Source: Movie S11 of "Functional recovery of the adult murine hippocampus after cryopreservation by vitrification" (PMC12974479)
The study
The authors load adult mouse brain slices (horizontal, 350 µm, containing the hippocampus) with a cryoprotectant mixture, V3 (dimethyl sulfoxide, ethylene glycol, formamide, polyvinylpyrrolidone), cool them to cryogenic temperature, rewarm them, and test structure, metabolism and electrophysiology.

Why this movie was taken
It belongs to a series varying the final V3 concentration and the rewarming speed. Here one slice loaded with 59% w/v V3, the study's standard concentration, is rapidly rewarmed by covering it with 65% w/v V3 solution at -10 °C (the general slice protocol rewarms in 52%). Stereomicroscopy, lit from behind; no fluorescent marker. The authors read a transparent slice as glass-like and a dull, opaque one as containing ice. The slice rests on a polyester mesh (mesh size 74 µm, usable as scale). Single view; no clock or labels. Many frames are repeats (about 333 distinct of 1503), and real timing is not given. Identified from file number and caption; nothing printed in the two frames supplied confirms the concentration.

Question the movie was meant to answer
Is there visible ice in the slice from cooling, or does any appear during rapid rewarming, at this concentration?

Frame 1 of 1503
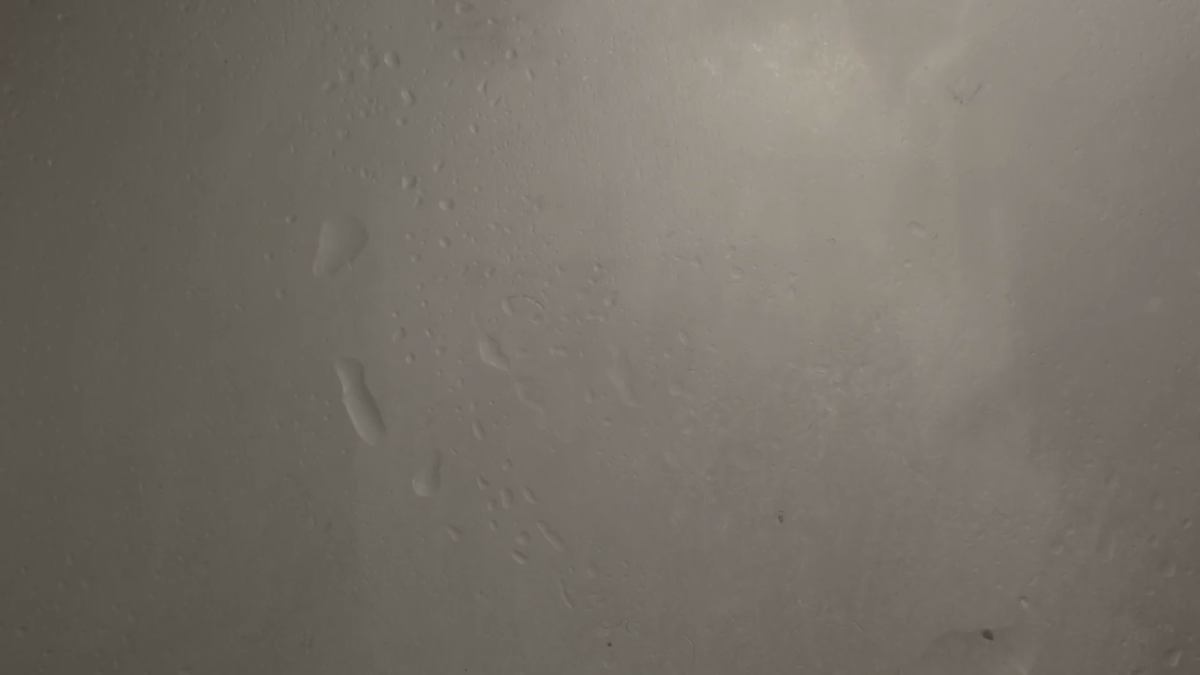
The system is a horizontal slice of adult mouse brain, 350 µm thick, whose hippocampus holds densely packed neurons and their synapses among glia, vessels and myelinated axons. Normally about four-fifths of such tissue is water, shared between cells and a narrow extracellular space. On ordinary freezing, ice draws water out of cells, concentrates solutes and can tear membranes and synaptic contacts. V3 is meant to prevent this: dimethyl sulfoxide, ethylene glycol and formamide enter cells and replace water, while polyvinylpyrrolidone, too large to cross membranes readily, acts mainly outside them. If enough has permeated, cooling arrests the remaining water as a glass. Rewarming is the second hazard, because molecules regain mobility while still below the melting point, so nuclei formed during cooling can grow; fast warming with cold 65% V3 should shorten that window. Ice would scatter the transmitted light and make the tissue dull.

The slice's state cannot yet be read. No tissue outline, hippocampal layering or 74 µm mesh weave is recognisable, only a dim, hazy backlit surface bearing droplets, probably condensation or residual solution. The slice has probably not been brought into view, so neither this haze nor the absence of opaque tissue is evidence about ice.

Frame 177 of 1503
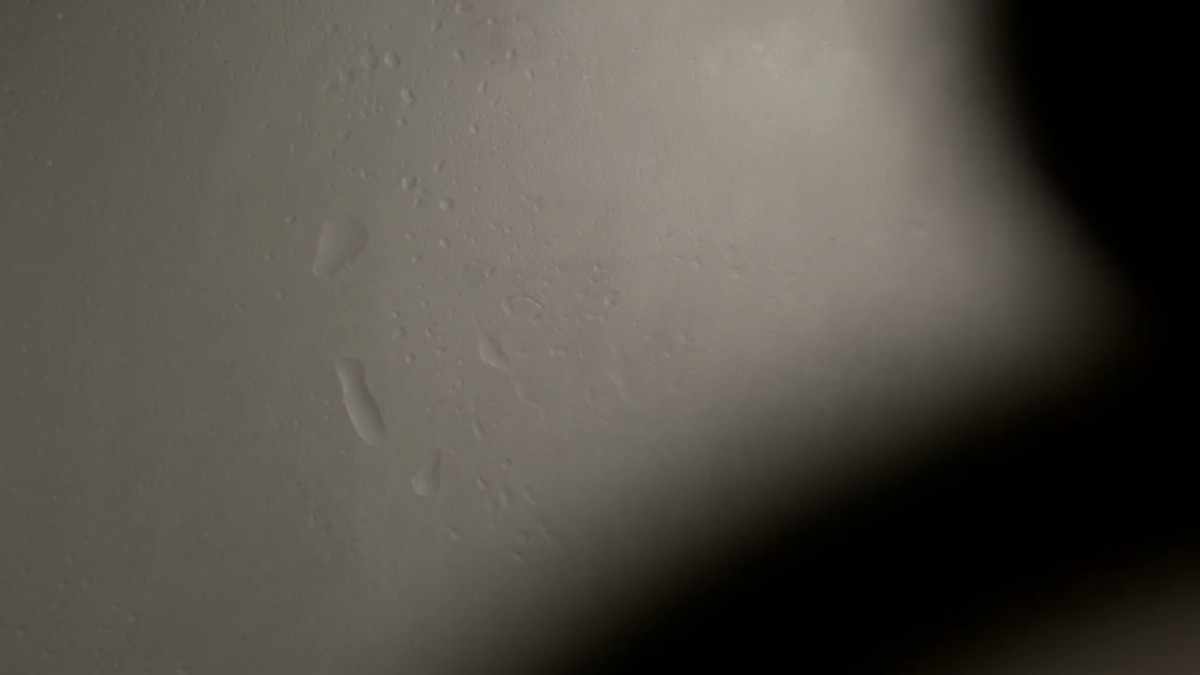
The brain slice still cannot be seen, so nothing can be said about ice in its cells. The backlit surface stayed unchanged until shortly before this frame, when a dark, strongly blurred shape came between the light and the camera. Ice-filled tissue would also look dark in transmitted light, but this shape is out of focus and blocks the light almost completely, so it is more likely a hand, tool or slice holder, perhaps delivering the slice.

If the slice is still held below its glass transition, waiting costs its cells little: water and solutes barely diffuse, and enzymes, ion pumps and synapses are arrested, so neither injury nor ice growth can progress appreciably. That changes during transfer. A slice this thin has little heat capacity and would start warming in room air before the 65% V3 reaches it, so any ice seen on arrival could date from cooling or from this brief exposure.

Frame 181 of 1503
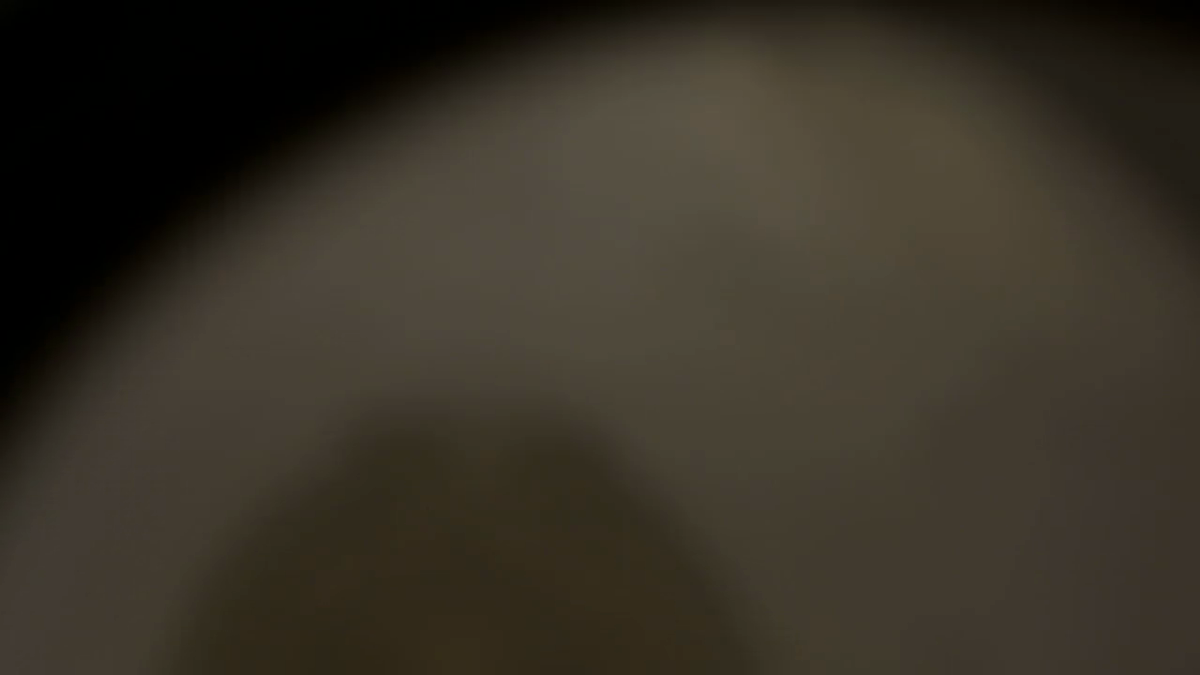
The brain slice has probably now arrived, still cold and before any visible rewarming solution. Within a few frames the dark shape gave way to a round, lit field, so it was most likely the rim of the slice's holder. Inside lies a tapering silhouette with a shallow notch at its tip, which fits two hemispheres meeting at the midline, probably at the frontal end, though no internal anatomy confirms this.

The tissue passes less light than its surroundings but does not block it. That could mean ice scattering within it, but glassy tissue can also look darker, because myelin and other lipid-rich membranes scatter light when their refractive index differs from the surrounding V3. Frost or cold vapour could add to this. With neither tissue nor mesh in focus, dullness cannot be told from blur and dim lighting, so ice from cooling remains undecided. If the slice is already warming in air, its glass may be softening and molecular mobility returning.

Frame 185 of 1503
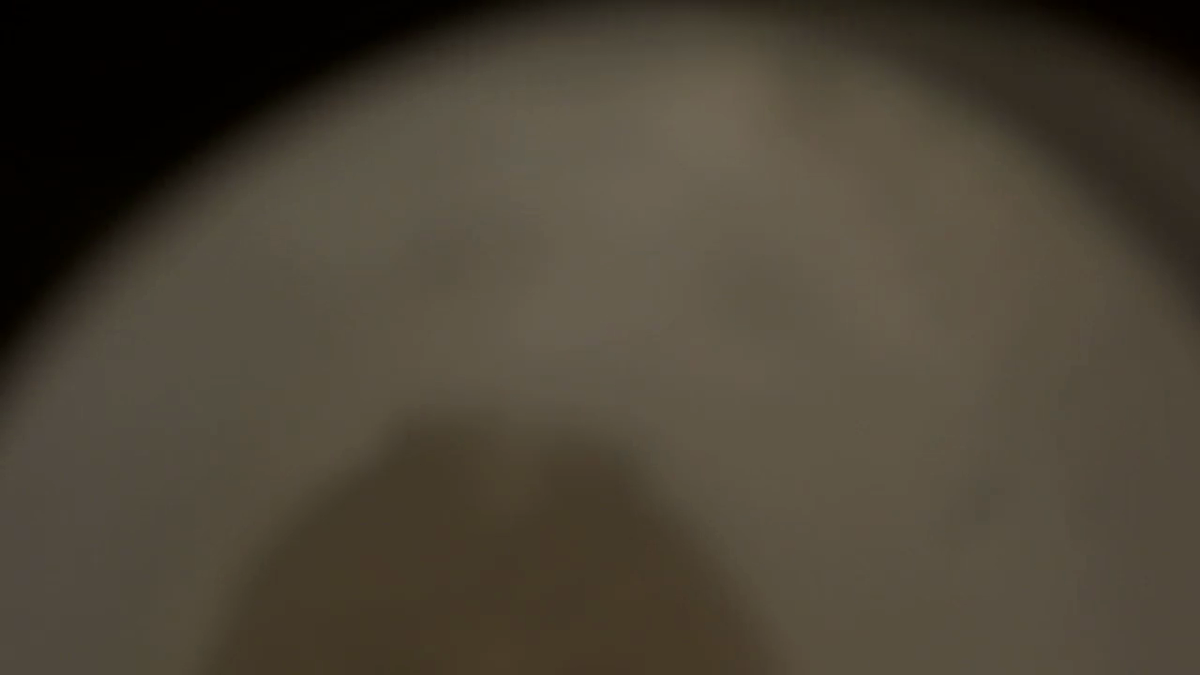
The slice shows no clear change of state over these few frames; it is still being moved into place, with no visible sign that the 65% V3 has reached it. The tissue looks brighter, but so does the empty field around it, and the holder rim and slice have both shifted. This fits better illumination or camera exposure than clearing tissue, so it is not evidence of ice melting or of glass softening.

The visible part of the slice is fairly even in tone, with no large opaque patch beside a clearer one. That argues weakly against coarse, patchy ice there, which might be expected if V3 had permeated unevenly. Fine ice spread throughout would look just as even, and the blur would hide small crystals. If the notch does mark the frontal midline, the hippocampus lies farther back, outside the view, and its state remains unknown.

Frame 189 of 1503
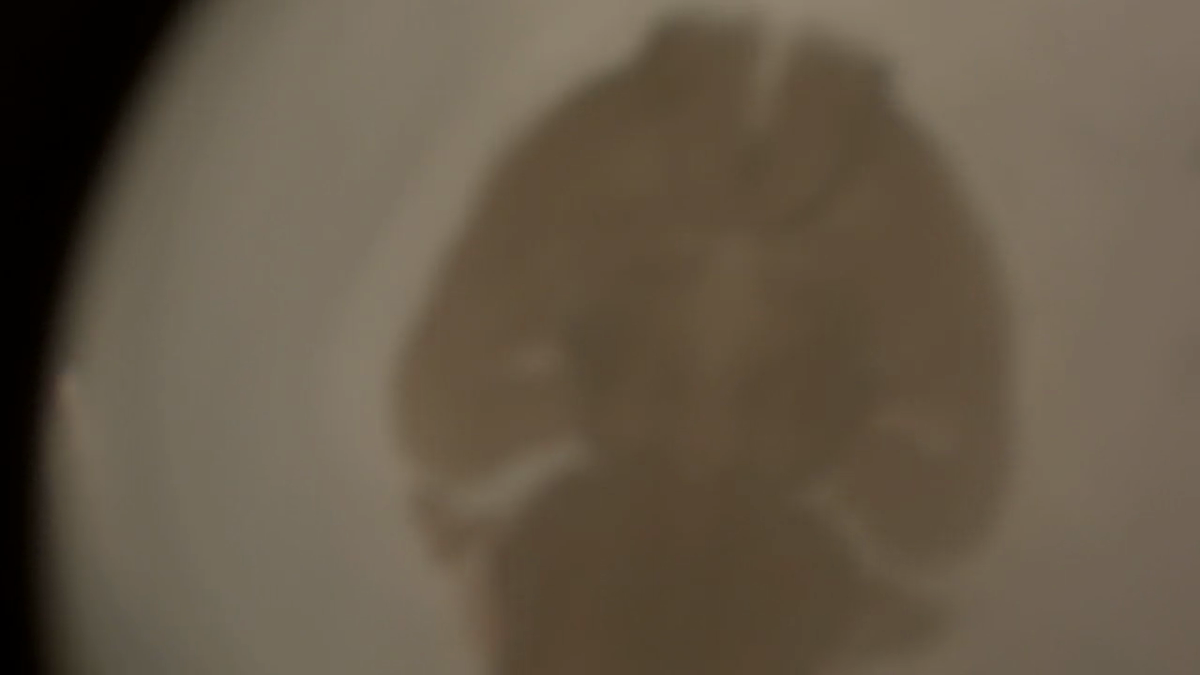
The slice is being moved into view rather than visibly changing state, and its anatomy can now be read. The cleft at the narrow end continues between the two halves, supporting the earlier reading of frontal hemispheres. Farther back, paired bright gaps separate the posterior cortical lobes from the central brainstem region. The hippocampi probably lie in those lobes, near the small pale slits that may be ventricular spaces, but their cell layers are not resolved.

The tissue transmits light throughout the visible part, with no white or opaque patches, which argues against extensive coarse ice from cooling. Its darkest part is the midline tissue at the back, probably midbrain or hindbrain, where dense myelin normally scatters light. This roughly symmetrical pattern fits anatomy better than randomly scattered ice, although myelin-rich tissue may also take up V3 more slowly, so fine ice there remains possible. The overall brightening again includes the empty field, and no arrival of 65% V3 is visible, so it does not show melting.

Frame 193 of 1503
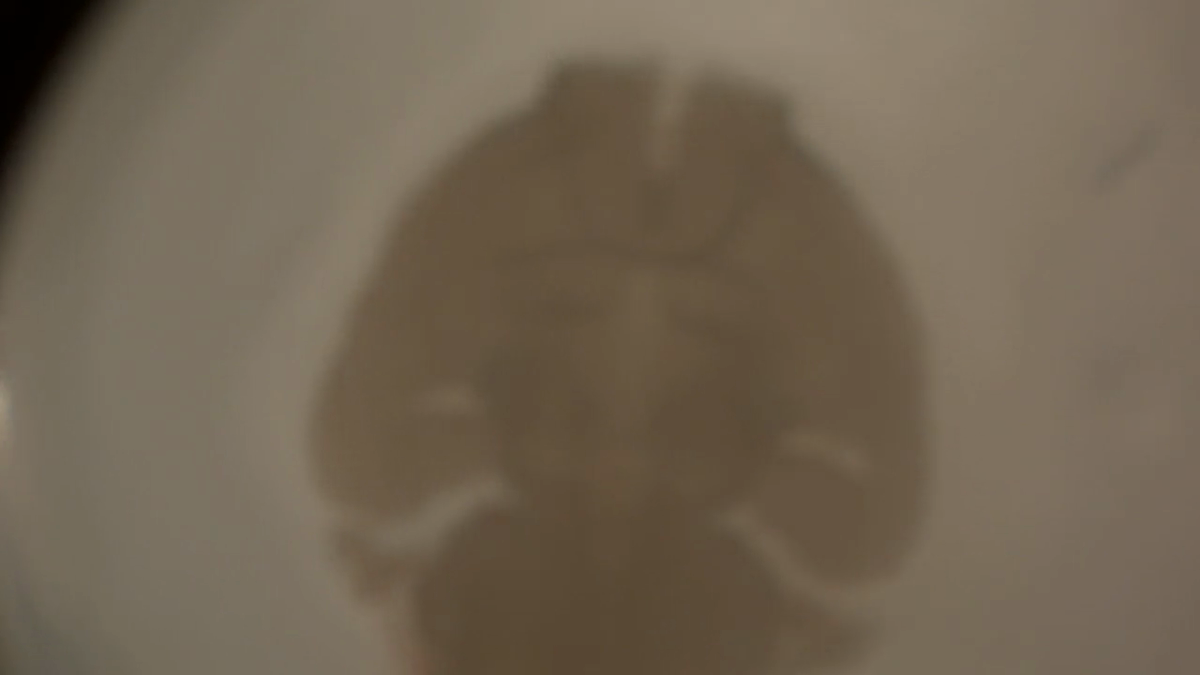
The slice shows no visible change of state; it has shifted within the view, and slightly better definition now reveals more of its anatomy. A thin dark band crosses the midline behind the frontal cleft, with at least one arm curving forward. It is probably a myelinated commissure, either the anterior commissure or the front of the corpus callosum. Behind it lie paired darker regions, probably thalamus, and the pale slits in the posterior lobes are now clearly paired, as ventricular spaces beside the hippocampi would be.

Light loss therefore follows fibre tracts and nuclei, which strengthens the myelin explanation: stacked membranes scatter light even in glassy tissue. Traceable tracts do not rule out ice, however. In the study's slow-rewarming movie at this concentration, ice showed as a dark granular mottle in cortex and deep grey matter, and the commissure stayed traceable among the grains. No such mottle is seen here, but the tissue is still too soft in focus to exclude it. The tissue keeps its contrast with the surrounding field, and no advancing solution front is visible, so rewarming by the 65% V3 has not demonstrably begun.

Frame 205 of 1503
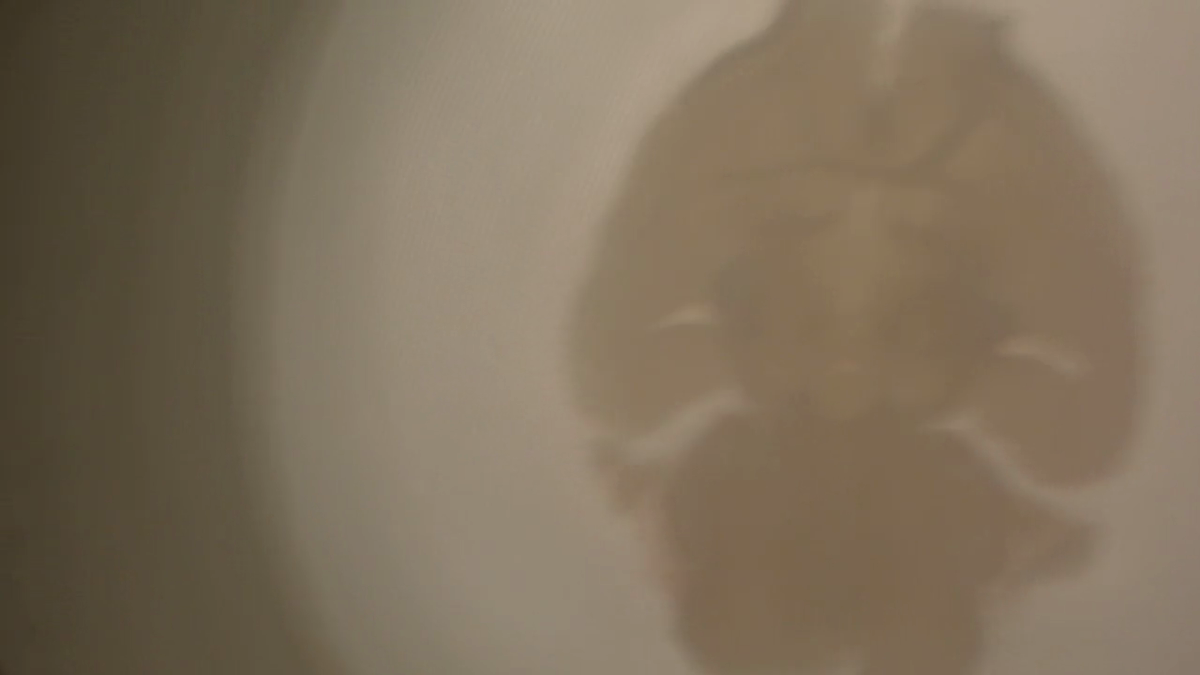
The slice still shows no change of state, but its whole rear half is now in view and reveals no opaque, ice-like patch. The posterior mass, now seen to its blunt, notched end with small side lobes, is probably pons and cerebellum. It remains the darkest region, as dense myelin alone could explain.

Midway through the interval, the dark band resolved into two arms curving forward from the midline, with fainter branches running sideways. That pattern favours the anterior commissure, whose forward limbs connect olfactory regions and whose rear limbs reach the temporal lobes, although the front of the corpus callosum is not excluded. If so, this is a fairly ventral slice, and the posterior lobes hold ventral hippocampus.

Even where these tracts sharpened, no dark granular mottle appeared between them, which argues against coarse ice; fine ice could persist. Tissue and empty field brightened together while the holder shifted, so this is not melting, and no 65% V3 front is identifiable.

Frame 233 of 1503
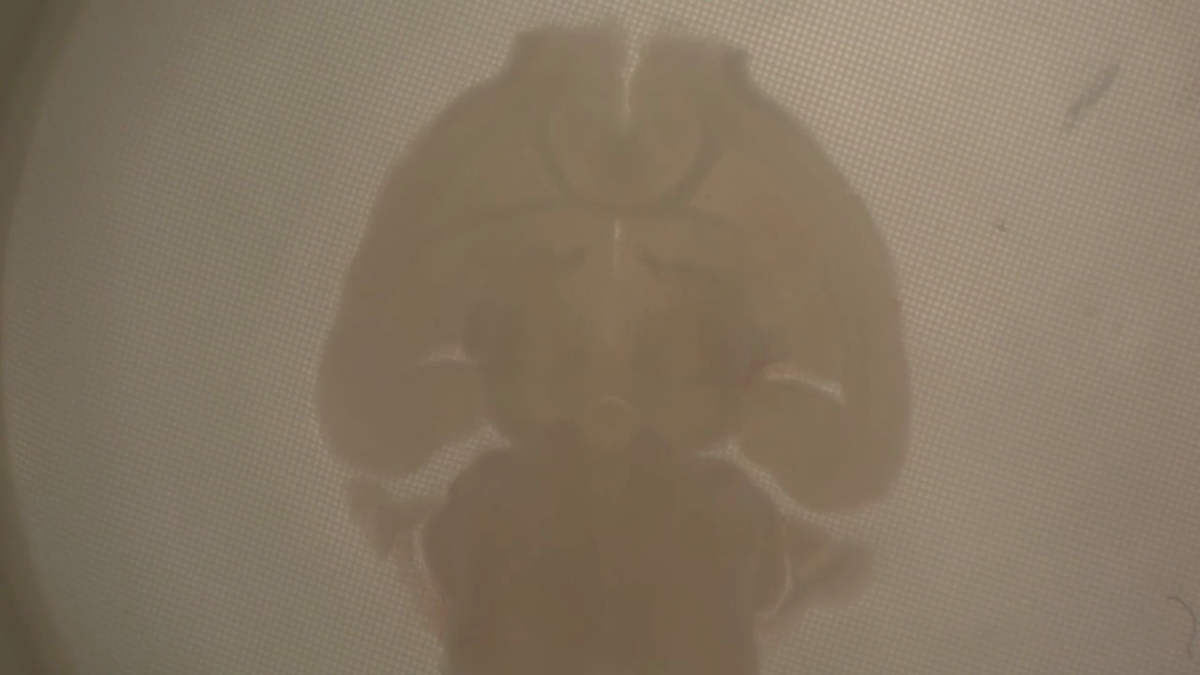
The slice keeps the same optical state as it comes into focus, and no new ice appears. The brief softening midway blurs tissue and mesh together, so it is defocus. The dark midline band is now a complete arch with two forward limbs and lateral branches, making the anterior commissure the best reading. The narrow midline cleft behind it is probably the third ventricle, so the paired dark regions I called thalamus may include hypothalamus and the fibre-rich internal capsule or cerebral peduncles.

The mesh is crisp up to the tissue edge and within the gaps, so the surrounding residual V3 shows no obvious ice, unless a small dark smear on the mesh beside the frontal tissue is frost or frozen solution. The tissue between the tracts is smooth, without the dark granular mottle that ice made in the study's slow-rewarming movie of what looks like this same slice. The weave is hardly visible through the tissue, but in that movie it also stayed faint after the ice had gone, at roughly a tenth of its bare contrast over cortex, so ordinary scattering can hide it. Fine, even ice remains possible. No solution front crosses the slice, leaving rewarming by 65% V3 undemonstrated.

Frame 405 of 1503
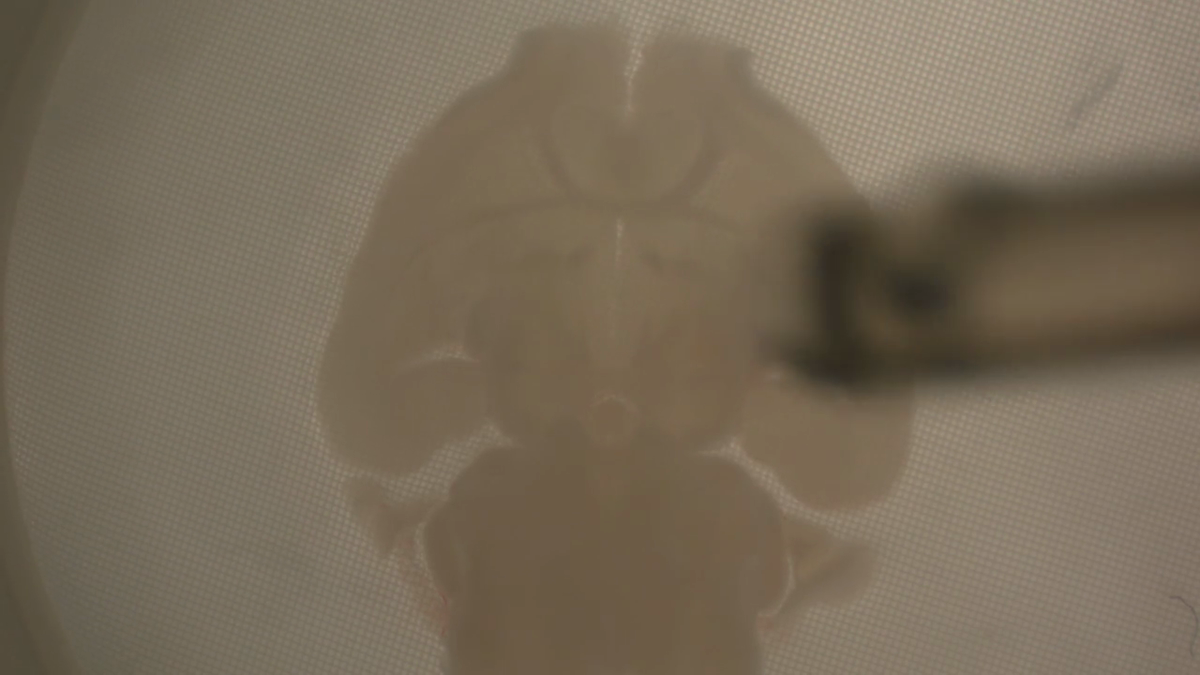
The slice holds a stable optical state until a blurred, partly see-through tool comes in over one hemisphere, probably a pipette about to deliver the 65% V3. Before that, the commissure's arch, the midline cleft and the ventricular slits keep their form; no whitening spreads from the tissue edge or a tract, and no granular mottle develops between them. So no visible ice grew while the slice waited. Either it was still too cold for water molecules to assemble into crystals quickly, or V3 kept any growth below what this view can detect; the frames cannot say which, and repeated frames make the wait's length uncertain.

The paired darker regions beside the midline, the hindbrain and the cortex let through nearly the same light throughout the wait, to within about 2%, and do not change as the tool arrives, so nothing has cleared or dulled. No liquid front is visible yet. When it comes, the solution should carry the tissue quickly through the temperatures where nuclei can grow, and being more concentrated than the 59% inside, it should not dilute the cells' V3 and make freezing easier.

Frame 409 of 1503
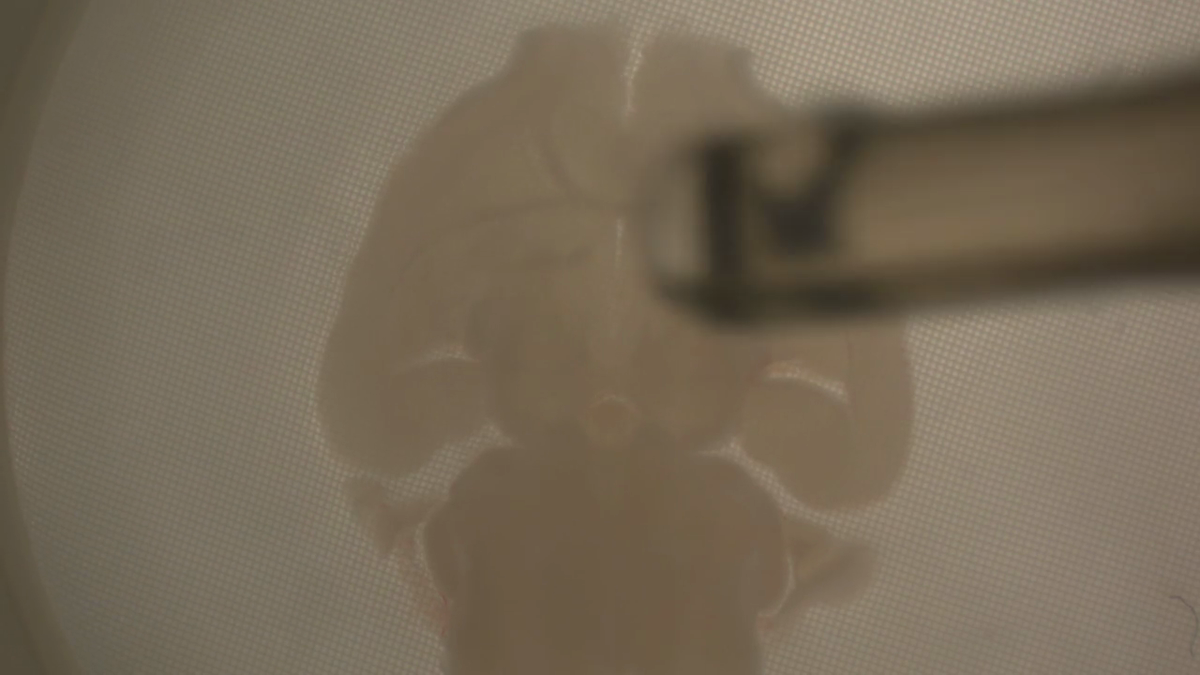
The slice has still not visibly responded: the delivery tool is moving in over the midline, but the 65% V3 does not appear to have spread across the tissue. A clear, rounded bulge at the tool's tip may be solution about to leave a pipette, though an out-of-focus rim would look similar.

As the tool moves inward, it uncovers the posterior lobe on its side. There the curved, probably ventricular slit again borders a rounded region likely to include hippocampus, and a thin dark line lateral to it is probably white matter. This tissue matches its partner across the midline and shows no whitening, so no coarse ice is evident there.

The visible limb of the commissure looks slightly fainter. Scattering would fall if V3 wetted the surface or better matched the refractive index of the membranes, but the tool also alters the lighting. With tissue edges and neighbouring mesh unchanged, this is not yet evidence of rewarming.

